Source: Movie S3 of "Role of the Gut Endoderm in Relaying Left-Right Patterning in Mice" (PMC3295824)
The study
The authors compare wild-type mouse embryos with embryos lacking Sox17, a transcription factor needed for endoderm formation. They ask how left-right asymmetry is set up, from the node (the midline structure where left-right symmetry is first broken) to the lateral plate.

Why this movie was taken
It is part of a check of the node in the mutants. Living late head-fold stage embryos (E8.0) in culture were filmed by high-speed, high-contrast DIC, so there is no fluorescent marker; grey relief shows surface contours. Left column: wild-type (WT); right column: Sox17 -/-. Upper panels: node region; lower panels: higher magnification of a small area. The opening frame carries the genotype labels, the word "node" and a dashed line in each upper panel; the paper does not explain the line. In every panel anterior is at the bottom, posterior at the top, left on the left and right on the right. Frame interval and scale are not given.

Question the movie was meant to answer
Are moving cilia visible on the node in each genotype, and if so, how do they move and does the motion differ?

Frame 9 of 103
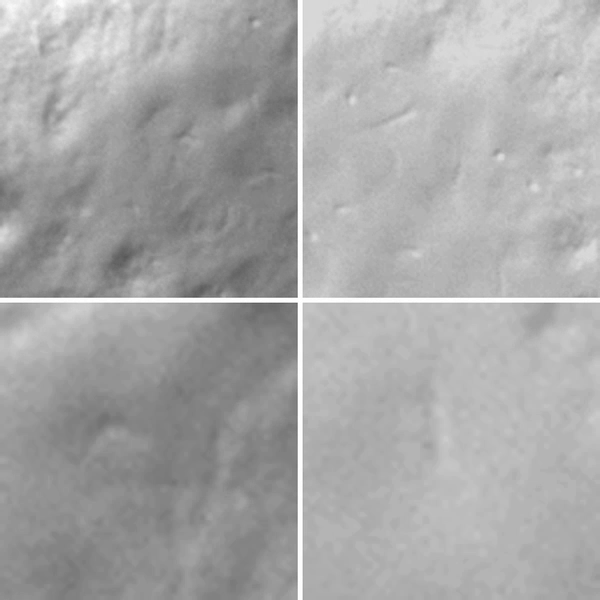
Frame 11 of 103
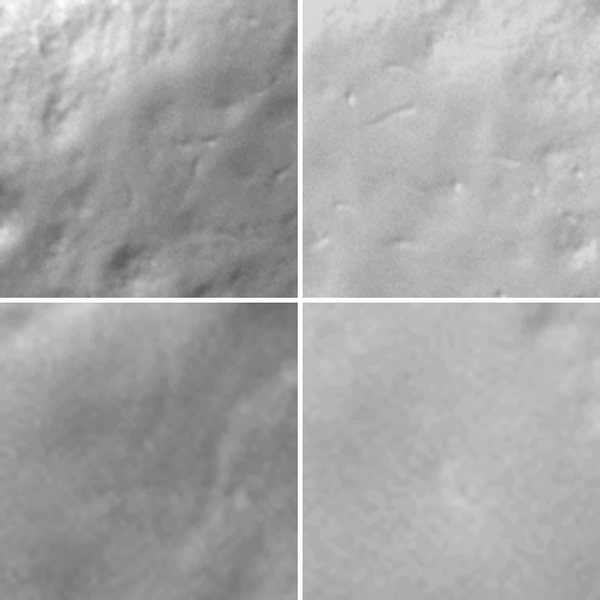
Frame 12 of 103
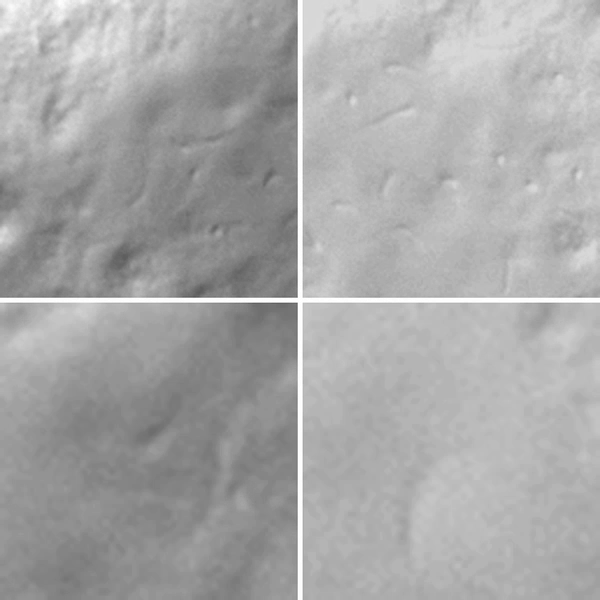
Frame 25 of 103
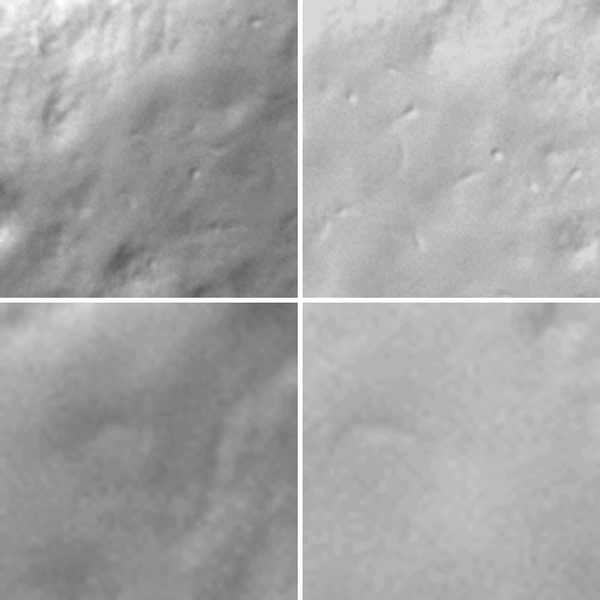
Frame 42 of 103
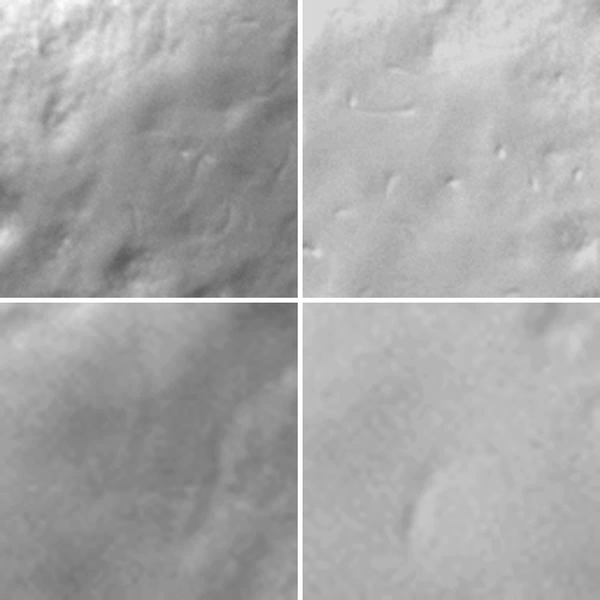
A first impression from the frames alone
The cilium's tip consistently trails its base, giving an independent cue to clockwise rotation. Seen: in the anterior-left pose (27, 38, 53, 70, 82) the inner part points more to the left while the tip bends anteriorly. In the left pose (25, 88) the tip again droops anteriorly. In the posterior-right pose (56, 73) the inner part points right and the tip points more posteriorly. In each case the tip lags if the cilium turns clockwise. The wild-type leftward arch (9, 82) bends the same way. Established knowledge: drag on a flexible rotor makes its distal part lag. Inference: curvature in single frames supports clockwise rotation without relying on frame order, so it speaks to the undersampling worry left open in the notes, and comparable bending would suggest similar stiffness or drag in both genotypes. A built-in bend in the axoneme could imitate it.

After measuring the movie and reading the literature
Two rotating node cilia curve with tips trailing
The one magnified cilium filmed in a normal mouse embryo and the one in a Sox17-lacking embryo are curved so that the tip usually points behind the base as they turn clockwise, but several other mutant cilia do not show this clearly and the movie cannot say whether drag or the cilium's own motors make the curve.

What could not be tested comes first. The movie has no scale, frame rate or viscosity change, so the cause of the bend is open; and the upper panels do not show it as a general property of mutant cilia.

In the two magnified cilia the trailing curve is real. The tip was behind the base, in the clockwise sense, in 58 of 66 mutant poses (median 28 degrees) and 38 of 40 wild-type poses (median 31), and in all 27 mutant poses longer than 80 pixels. Straight synthetic cilia in the same noise gave -0.4 +/- 5.3 degrees. The wrong-signed poses are mostly short and near end-on, with some upper-right ones. DIC hides about half the circle.

A cilium curved only in its radial plane should bend with opposite rotational sense on opposite flanks. Mutant lower-left and upper-right poses instead lag by 29 and 26 degrees; wild type by 59 and 29. Rotating-shape fits reject the opposite lag (5.5 against 3.75 pixels mutant, 6.0 against 3.5 wild type). They reject zero lag less firmly: 4.8 and 4.3 pixels, the lag fit winning in only 34 of 57 and 16 of 28 frames. Some bow is probably present too. A fixed bend in a non-spinning cilium is disfavoured by the same flank test.

Other cilia give a mixed picture. Of seven mutant sites one is clear (51 of 51), four are mixed, one panel-edge site agrees (13 of 16) and another disagrees (11 of 34). Three wild-type sites agree (27/28, 24/24, 12/14), two of them in one pose group only; two more agree only if the right end is the base.

The interpretation is only partly supported. Trailing need not mean drag. A rod estimate gives under half a degree at 1.7 micrometres, at most a few degrees at 3, and 24 only for a long, soft 5-micrometre cilium (assumed 10 Hz and water). Dynein-driven bending and twisting, the basis of rotation theory, could make the shape: about 55%, against 30% for drag. Both are inference. Hence curvature proves rotation direction independently only if drag makes it. Frame order (31/33 and 8/8 clockwise steps), published rotation and leftward beads are better evidence. One magnified cilium per genotype cannot show equal stiffness.

The paper reports comparable clockwise motion, and nothing on shape in the passages and Figure 4. Strong bending of node cilia is mentioned elsewhere; the nearest model I opened uses rigid rods. What is left as new is a signed lag in two cilia. Faster filming at varied viscosity would decide.

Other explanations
1. Passive drag lag (the reader's reading): about 30%. For: correct sign in 58/66 and 38/40 poses. Against: predicted bend is small unless the cilium is long and soft. Untested.
2. In-plane bow seen on a tilted cone, no lag: about 7%. Against: opposite flanks share the rotational sense; no-lag fit has larger error. For: the WT interval nearly reaches zero (0.5-13 px2), the lag fit wins in only 34/57 and 16/28 frames, and the two WT pose medians differ (59 and 29 deg), so some bow is likely present with the lag.
3. Built-in axonemal bend: about 6%. In a cilium that sweeps without spinning on its own axis, the sign relative to rotation would flip between opposite poses; it does not. It survives if the whole cilium spins with its rotation; spin was not measured.
4. DIC or fitting artefact: about 1% (a check control).
5. Aliased counter-clockwise rotation: unlikely; curvature alone excludes it only if the bend is drag. Published clockwise rotation and leftward beads argue against it more strongly.

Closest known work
Nearest opened: PMC6124027. Models motile node cilia as rigid rods and reviews theory where active sliding with bending and twisting resistance makes the rotation. Same process; no measured trailing curvature in the passages read.
PMC13267319 (opened): artificial node; says node cilia reach bending angles near 90 deg and contrasts its rigid-cilium simulation with the flexible bending of the cilia. No signed in vivo base-to-tip lag in the passages read.
PMC3866868 (opened): review; clockwise rotation seen ventrally, posterior tilt. No lag angle in the passages read.
PMC3295824 (opened): same movie, rotation only.
PMC4980428 (opened): Kupffer's vesicle flow model; zebrafish, no cilium shape measurement in the passages read.
PMC7105448 (opened): rigidity values, used only for the estimate.
Left as new: a signed lag measured in one WT and one mutant magnified cilium. Nonaka 2005 and Okada 2005 filmed node cilia and were not read, so earlier depiction of curved trailing cilia cannot be excluded.

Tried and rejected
Single-threshold tracking picked wrong objects on dim and end-on poses (frames 11, 72, 83, 91); replaced by pivot-restricted fits. FFT was dominated by slow drift; autocorrelation used. Matching the magnified cilium to the upper panel failed (best correlation 0.11-0.14), so magnified and upper cilia may not be independent. Pooled upper-panel counts (208/299 mutant, 120/185 WT) are weak: they mix overlapping cilia and uncertain bases. First rotor fit timed out; checks are short optimiser runs and reach different tilts at similar error. Genotype comparison of lag not attempted: one magnified cilium each, different tilts. Lag against local speed not tested: too few poses per turn.

